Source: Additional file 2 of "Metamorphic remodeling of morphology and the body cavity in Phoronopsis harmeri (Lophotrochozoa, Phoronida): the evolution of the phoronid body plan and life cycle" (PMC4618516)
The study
The authors collect competent planktonic larvae of this marine worm-like animal in the Sea of Japan, let them go through metamorphosis in the laboratory, and follow external form, body cavities and blood system with light, electron and confocal microscopy.

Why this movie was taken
It shows the ampulla, the terminal part of the juvenile body, in a live juvenile about 4 h old. It is a single colour light-microscope view, with no stain or reporter and no experimental treatment. The integument is transparent, so internal parts can be seen through it; the caption mentions main blood vessels (at the left) and blind capillaries on the oral-anal mesentery. In this species the erythrocytes are red. The frames carry no labels, so which internal structure is which is unsure. The movie is stated to be real time; frame interval, clock and scale are not given, and many frames are repeats.

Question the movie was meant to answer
How do the shape and position of the ampulla behave over time, and what, if anything, can be seen happening inside the body?

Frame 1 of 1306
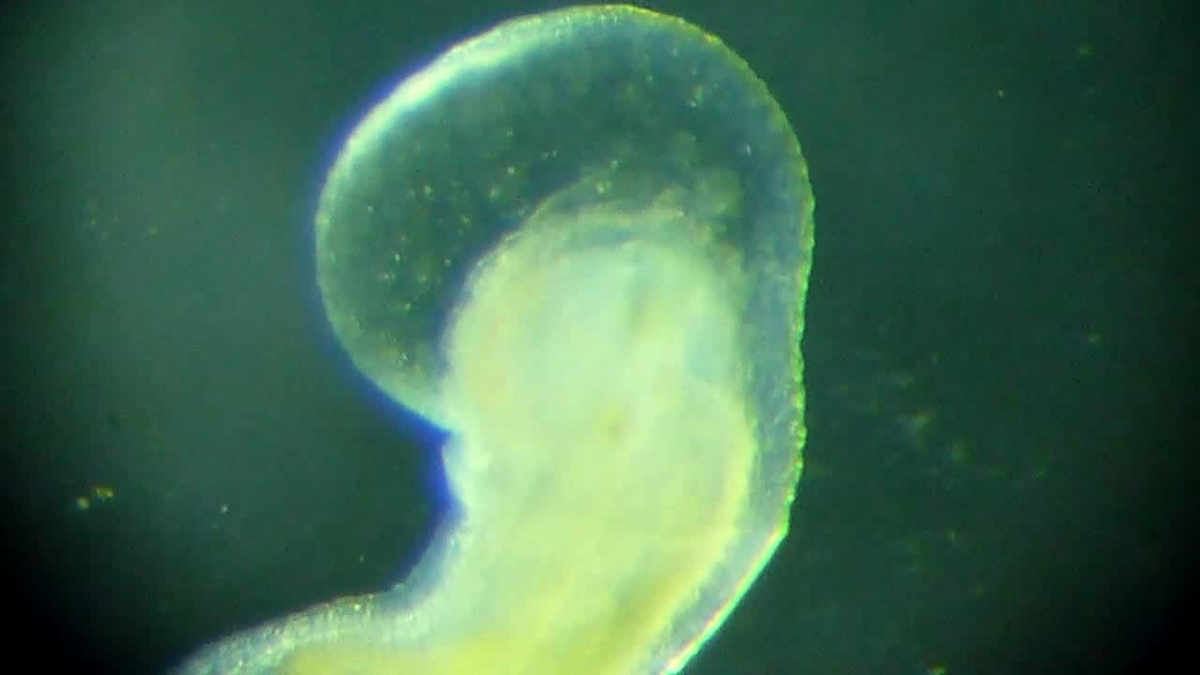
The ampulla, the swollen terminal end of the juvenile trunk, works as a fluid-filled bag around the gut. In phoronid metamorphosis generally, the larva everts its metasomal sac to make the trunk, and the gut is drawn in as a U-shaped loop. The body wall is epidermis over circular and longitudinal muscle. These muscles squeeze incompressible coelomic fluid, so a contraction in one place swells or lengthens another; phoronids use such a terminal bulb to burrow and anchor. Blood with haemoglobin-bearing erythrocytes is pumped by contractile vessels and can enter blind capillaries. The movie asks how far the muscles reshape and shift the ampulla, and whether its internal organs or blood visibly move.

Here the ampulla is inflated and bent to one side, its wall smooth and taut around a wide clear space, probably trunk coelom. A sharp notch on the concave side suggests locally contracted or folded wall, while the wall opposite is finely crinkled, perhaps from muscle shortening. The dense mass filling the trunk and ending short of the tip is probably the gut loop with its surrounding tissue. Small bright specks lie in or over the clear space, but their identity is unsure. I cannot distinguish vessels or erythrocytes, and one frame cannot show whether anything is moving.

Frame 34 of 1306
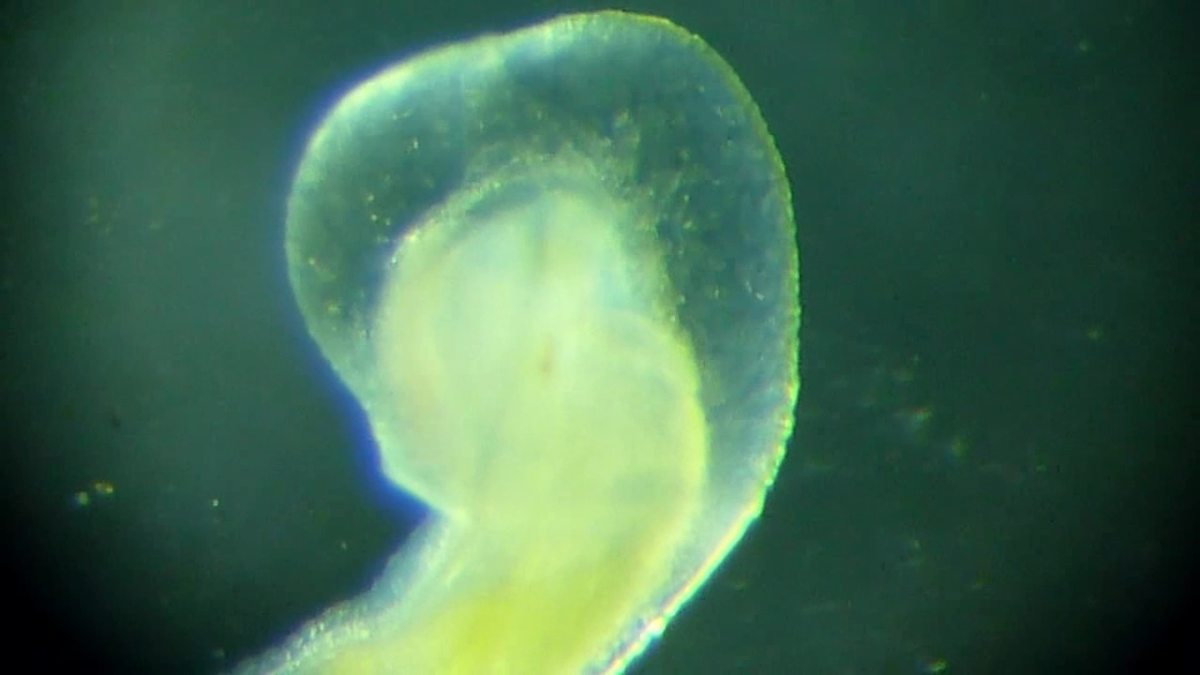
The body wall is reshaping the ampulla, and the gut shifts inside it. The dense mass slides toward the tip and the concave side, moving farther than the wall around it, while the clear space along the convex side widens. This fits muscles pushing a loosely suspended gut through coelomic fluid, with fluid filling the space the gut leaves. A slight turn of the body about its long axis could add to the effect.

The concave notch gradually opens into a blunt shoulder as the gut comes to lie against it, so it was a temporary fold, probably from local contraction that has now eased. Meanwhile the wall near the tip flattens into a shallow dip, which suggests contraction or a pressure change there. The convex wall remains finely beaded, so that texture may be epidermal rather than only muscle shortening.

A thin-walled arch stands off the gut front for most of the interval, then drops flat against it within a few frames at the end. It could be a vessel emptying, though one collapse cannot separate that from a shifting fold. A small brownish spot travels with the gut mass, so it probably belongs to it. No red cells are resolved.

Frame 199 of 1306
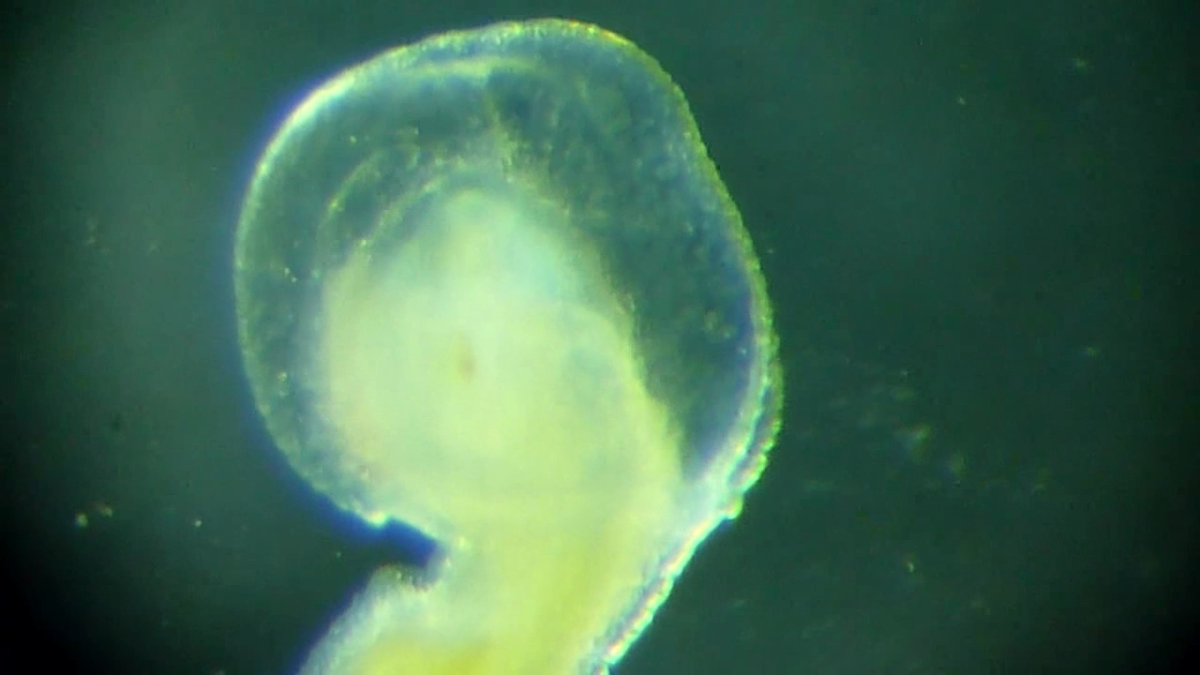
The body wall squeezes a neck at the base of the ampulla, so the ampulla becomes a rounder bulb set off from the trunk. The concave notch returns and deepens into a cleft. Opposite it, the wall puckers and closes against the gut, pinching off the clear space there. Narrowing from both sides suggests circular muscle contraction, though bending by longitudinal muscles on the concave side could add to it. The notch I described as eased is therefore better read as a flexure that can open and close again. Near the tip, the dip deepens into a crease, then smooths out while the convex flank flattens. A faint strand runs from the gut toward the former crease, possibly mesentery or a vessel.

Inside, the arch on the gut front pulses. It swells away from the gut within about ten frames near frames 54, 110 and 170, holds, and collapses quickly near 84 and 146. The regular interval of about 60 frames, while the wall changes slowly, makes a contractile vessel filling and emptying the best reading; a passive fold should not keep such time.

A slightly redder band follows the concave gut margin, where a main vessel may lie, but colour fringing could contribute. No red cells or flow within a vessel can be resolved.

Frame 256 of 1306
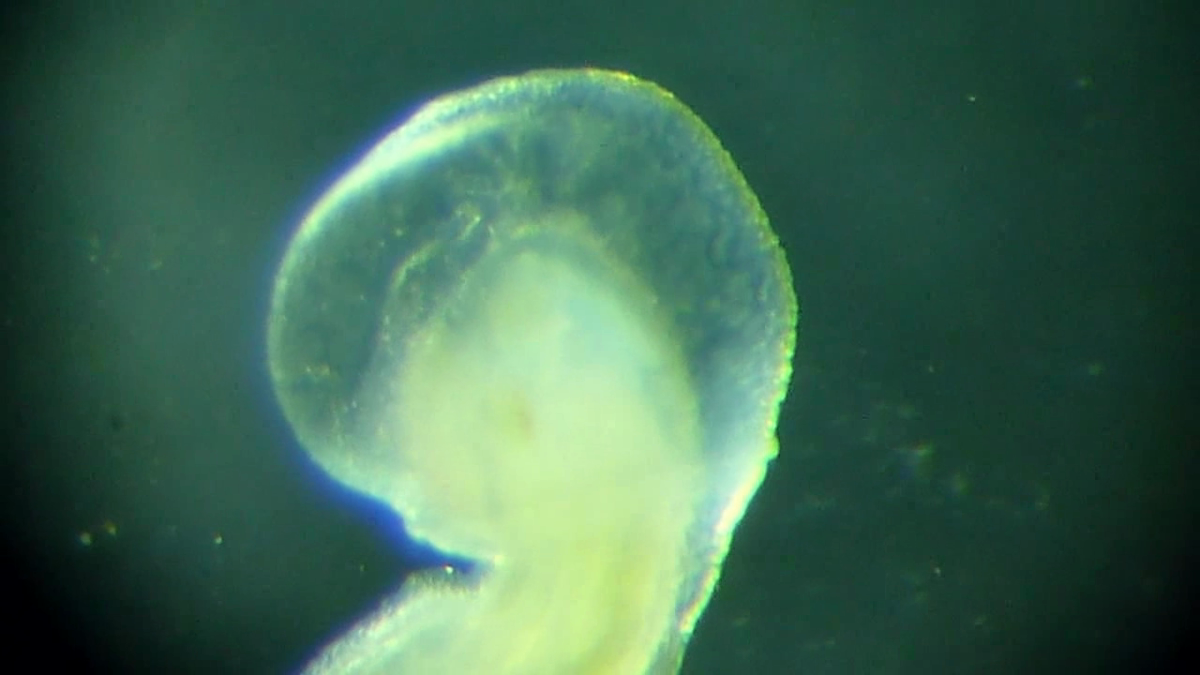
The juvenile draws its gut back toward the trunk and the convex side, reversing the earlier slide. The gut and its brownish spot travel farther than the surrounding wall, so coelomic space widens on the concave side and narrows opposite. The ampulla shortens slightly and its flattened convex flank rounds out, while the wall near the tip on the concave side forms a thick double contour. Longitudinal muscles have probably shortened and folded it there. The flexure cleft persists, but a pale strip reopens beside the gut on the convex side, so the neck's seal was brief.

The arch beside the gut front completes another beat: it collapses near frame 207, lies flat, then swells again near 231 and stands off with two visible margins. Both events keep the earlier spacing of about 60 frames, although the gut is now moving the other way. That strengthens the reading of a contractile vessel emptying and refilling over a shifting peritoneal fold or body rotation. No red erythrocytes are resolved. Several faint strands now fan from the gut toward the tip, perhaps mesentery or blind capillaries.

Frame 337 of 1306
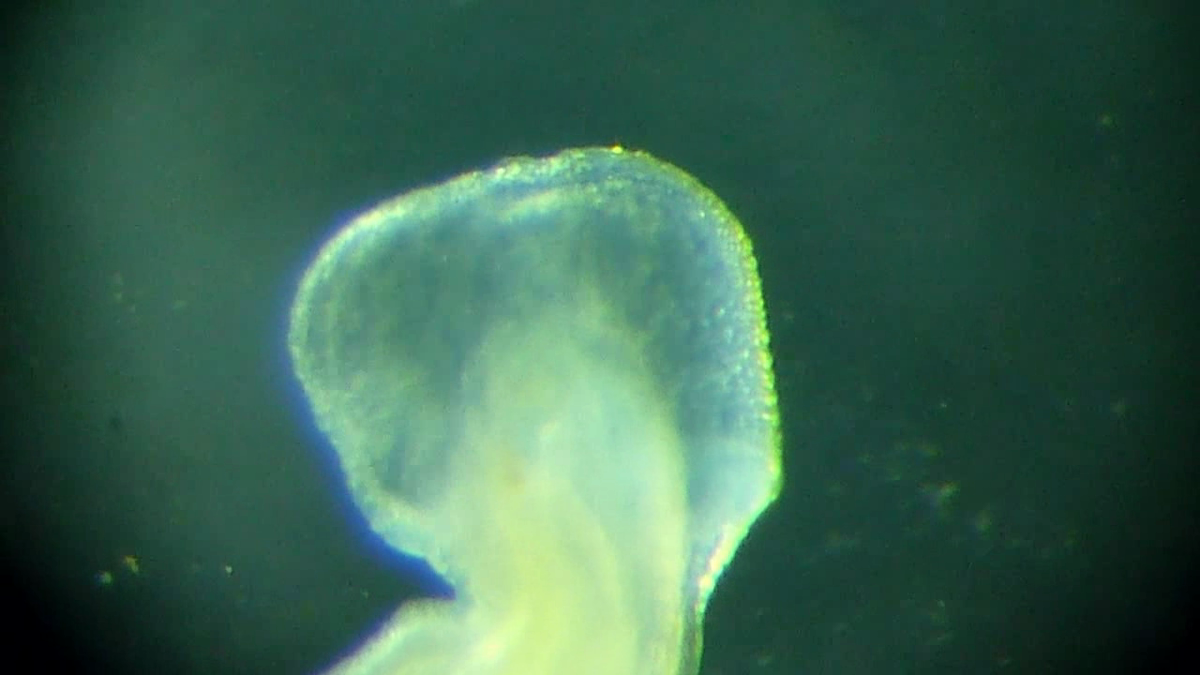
The juvenile shortens its ampulla, drawing the tip wall and gut toward the trunk, although about half of the apparent descent of the tip is shared by debris outside. The gut front retreats slightly farther than the wall; its brownish spot follows less far and shifts toward the concave side. This fits longitudinal muscle contraction. As the tip and both flanks flatten, the round bulb becomes boxy, with an abrupt shoulder at the convex base. The concave flank straightens most quickly at the end, while the flexure cleft becomes shallower. The double contour shifts toward the tip and the wall there grows bumpier, supporting a travelling fold in shortened wall.

The outline becomes both shorter and narrower. Because coelomic fluid is incompressible, some has probably moved into the trunk, or the ampulla has deepened or turned out of view. The gut also looks narrower, and clear space opens on its concave side, so rotation probably contributes.

The arched vessel draws in against the gut from about frame 262, roughly 55 frames after its previous collapse and so on its rhythm. It then blurs with the gut front, and no further beat can be followed. Red cells and blood flow remain unrecognisable.

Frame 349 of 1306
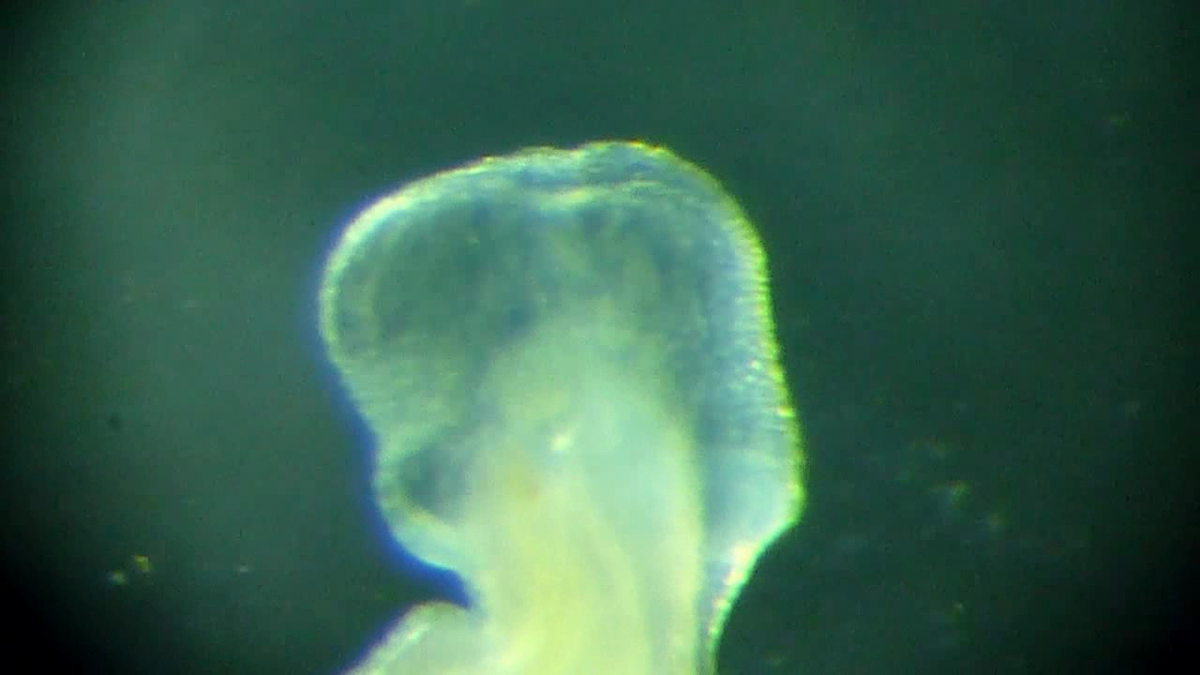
The juvenile keeps contracting its ampulla, and the concave flank now buckles inward partway along. The straight wall there starts to dent early in the interval and deepens fastest at the end, leaving a small clear pocket, probably coelomic fluid, bulging between the new dent and the older flexure cleft. The opposite flank does not pinch in but keeps its basal shoulder, so this is not a symmetrical ring of circular muscle contraction. One-sided longitudinal shortening that folds slack wall is more likely, although a local circular contraction could look similar.

Fine transverse wrinkles replace some of the beading on the convex flank and also appear beside the new dent, which supports lengthwise shortening of the wall on both sides. The tip wall sinks into a shallow dip between two low swellings, and its double contour sharpens, probably as an infolding. The gut and its brownish spot retreat only slightly toward the trunk, so the wall now changes more than the gut.

Part of the sideways shift is shared by debris outside the animal and is not a body movement. Blood flow is still not recognisable.

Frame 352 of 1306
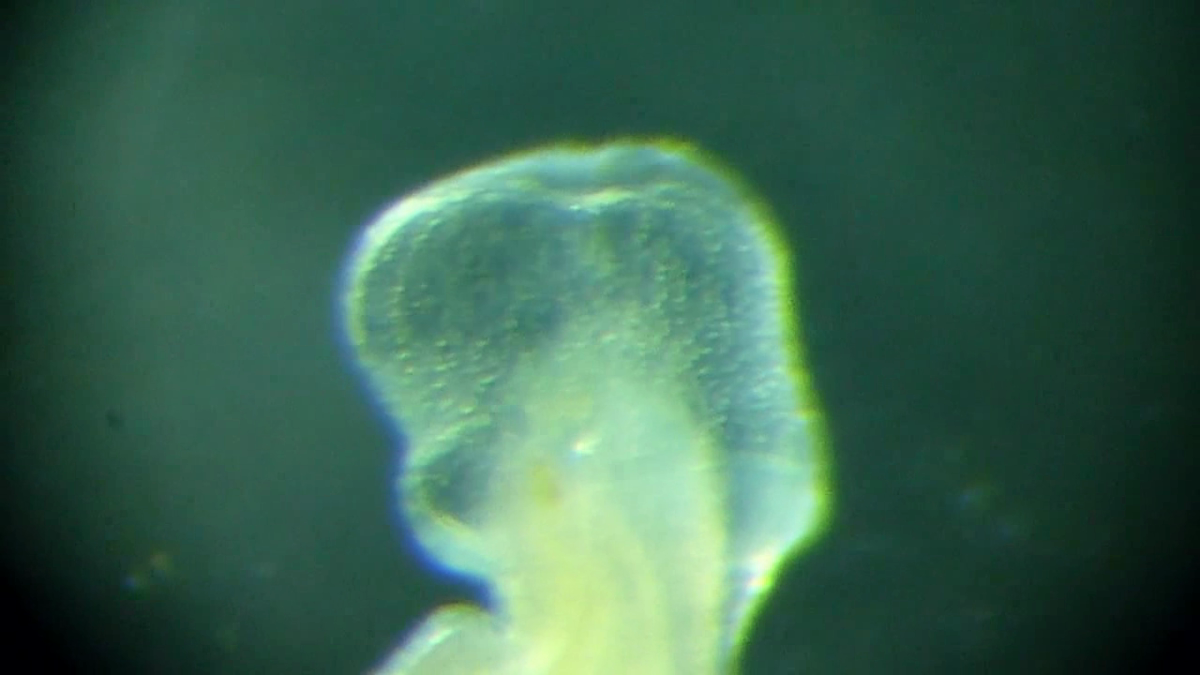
The juvenile holds its contracted shape: the concave dent, flexure cleft, basal shoulder and tip dip all persist. The ampulla's sideways displacement is shared by debris outside, so it is not a body movement.

What is new is a view of the near body wall, which a focus change brings out abruptly. Its surface carries many fine bumps, partly in short transverse rows, and they lie over both the clear coelomic space and the gut front, so they belong to the wall and not to the body cavity. They are probably epidermal cells or gland openings (phoronid ampullar epidermis is rich in glands), crowded into ridges by lengthwise shortening. The beaded flank is probably this same relief in profile, and the specks I noted at the start may be too.

The bumps thin out toward the base, beyond a faint transverse line near the shoulder. That could mark a smoother, less wrinkled wall, or wall lying out of focus. The brownish spot stays with the gut, and no blood flow is recognisable.

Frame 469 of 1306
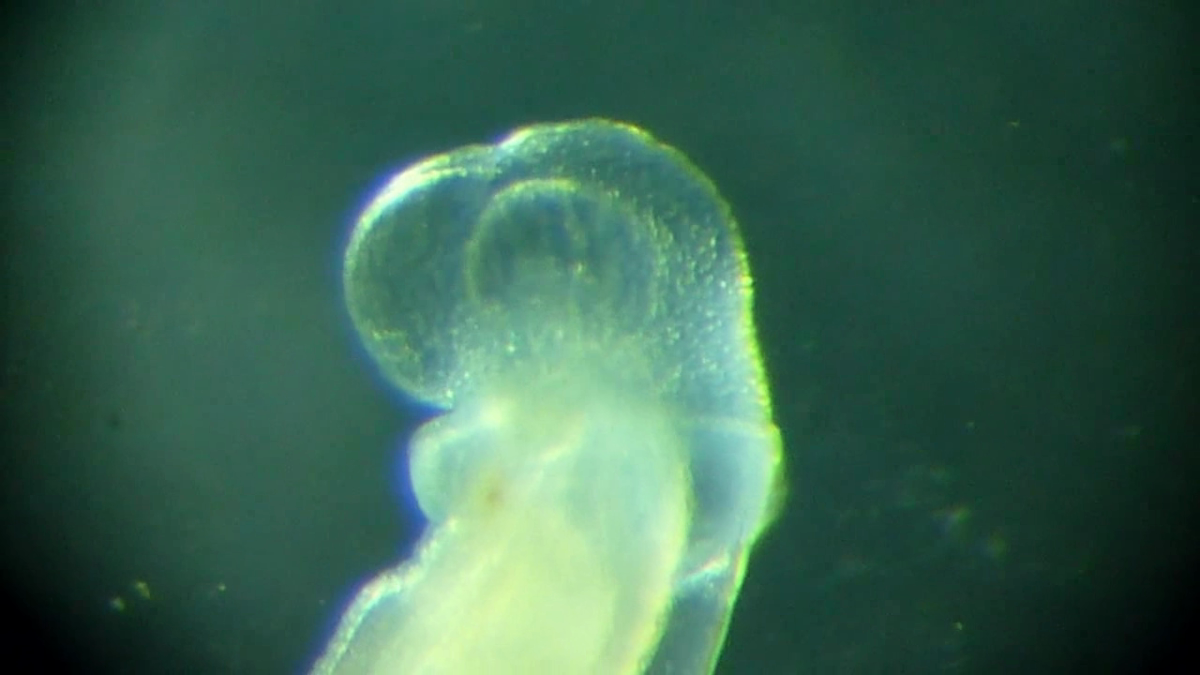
The body wall closes a waist between the tip and the gut-filled base, making the tip a rounded, clear bulb. The concave dent deepens quickly into a furrow across the near face, and this time the convex flank also draws in, which favours circular muscle. My earlier view of one-sided buckling holds for its start only. The waist then holds before easing on the convex side, while the concave cleft persists.

Deeper focus now shows organs inside the coelom of the bulb. A strand hangs from the innermost point of the tip dip toward the gut, which suggests a mesentery tethering the tip. From about frame 394, several finger-like tubes with double outlines lie near its inner end. They lengthen, a clear loop beside them swells and curls near 409–430, and the tubes shorten by 448, then lengthen again. They are probably the blind capillaries on the mesentery named in the caption, and the changes suggest that they contract, although tilt and focus could contribute.

Later a curved rim moves inward from the convex side and tightens into a ring as the tip wall notches. Bumpy wall surrounds it, so it is probably an infolding of contracting wall. The bumps still end at the shoulder line. No red cells or flow can be seen.

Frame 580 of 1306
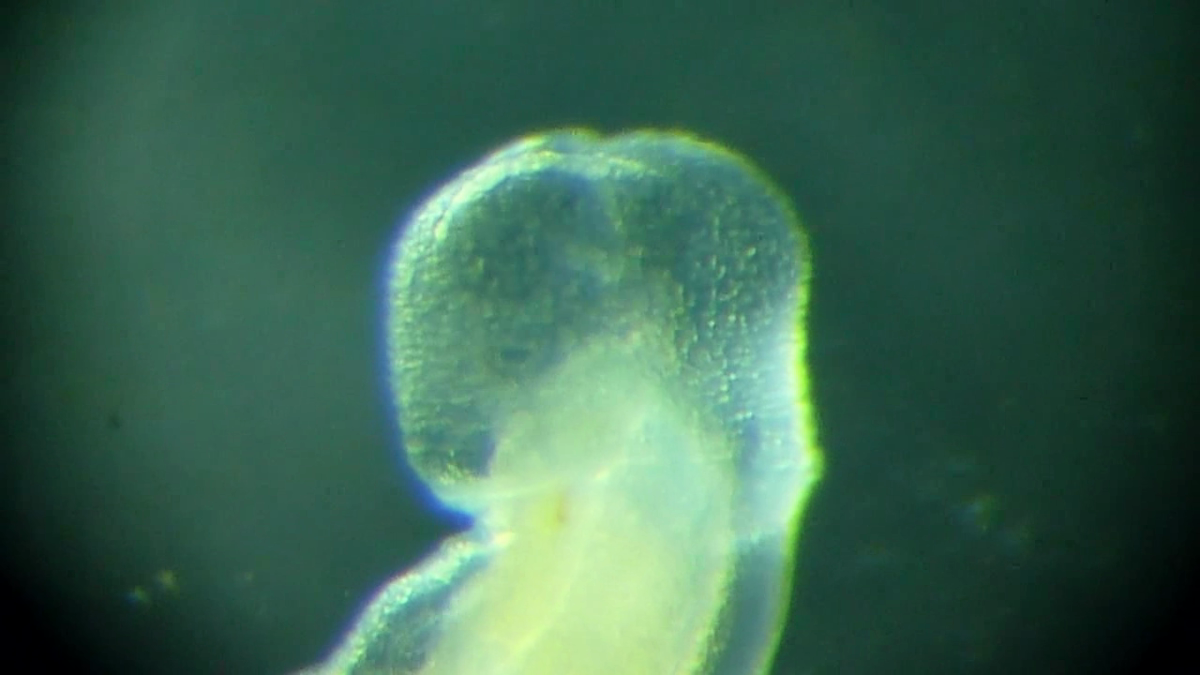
The juvenile releases the waist and reinflates the ampulla into one broad chamber. The upper concave cleft opens first and quickly, its two bulges merging into a continuous flank, which suggests that circular muscle relaxes and lets coelomic fluid spread between bulb and base. The ring then widens into an arc and fades, supporting a wall infolding rather than a closed fluid pocket.

The tip stays puckered longer, its notch briefly splitting into several creases before easing to a shallow dip. The lower flexure cleft persists, and a crease now runs from it across the gut, so contraction probably continues at the trunk boundary.

A rounded gut front becomes visible beyond the brownish spot, but the spot barely approaches the tip, so the opening furrow probably uncovered it. The shoulder line fades as the convex bulge flattens, so it was probably a fold's rim rather than the fixed boundary I proposed.

Transverse rows of bumps remain. The spot looks redder and elongated, but no blood flow shows.

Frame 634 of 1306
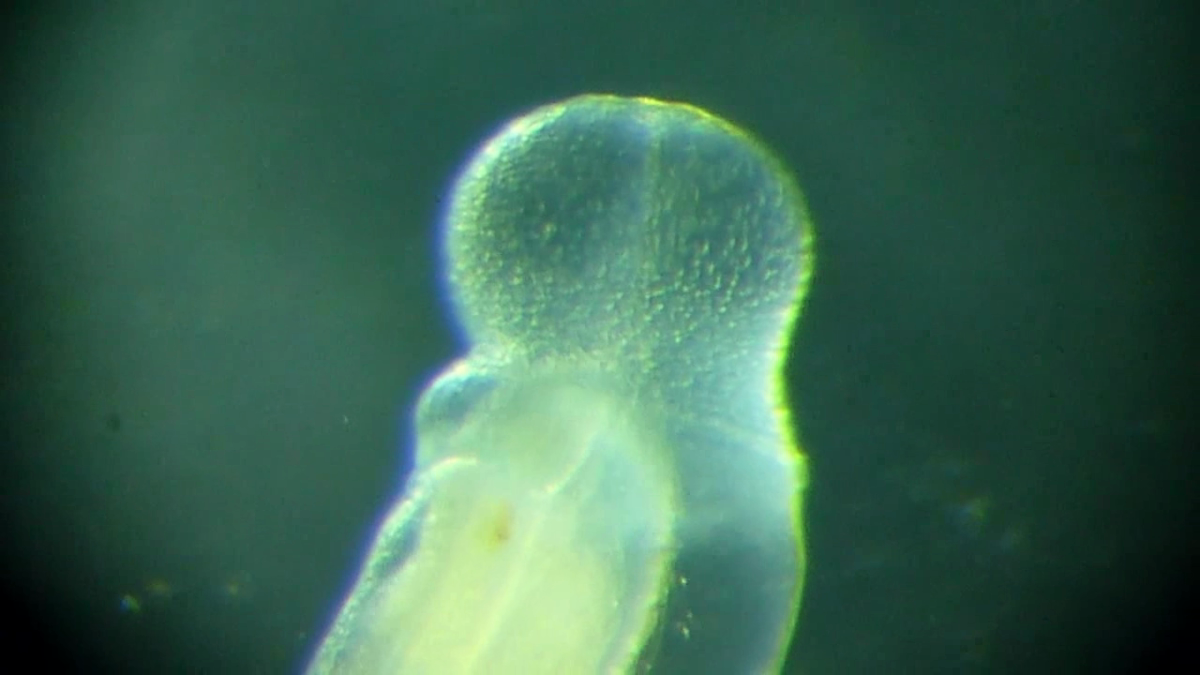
The juvenile squeezes a new waist just beyond the gut while unbending its trunk, so the tip becomes a round, clear bulb again. The puckered tip smooths and extends first; then both flanks draw in, with the concave side deepening more. This again favours circular muscle driving coelomic fluid tipward, as in a burrowing or anchoring bulb, although nothing here gives it a substrate to grip.

As the waist tightens, the bumps lose their transverse rows and spread into separate dots, which supports the rows being a product of lengthwise shortening. Between the waist and the old flexure cleft, the wall bulges as a shrinking clear pocket. The cleft itself flattens as the trunk straightens, so contraction there is easing.

The gut and its spot swing toward the concave side, opening coelomic space on the convex side. A lengthwise strand runs from the tip to a small tuft ahead of the gut, then thins to a line as the near-wall bumps sharpen. Its course matches the strand seen in the earlier bulb, so mesentery, perhaps carrying blind capillaries, is likelier than a wall fold. Blood flow is not visible.

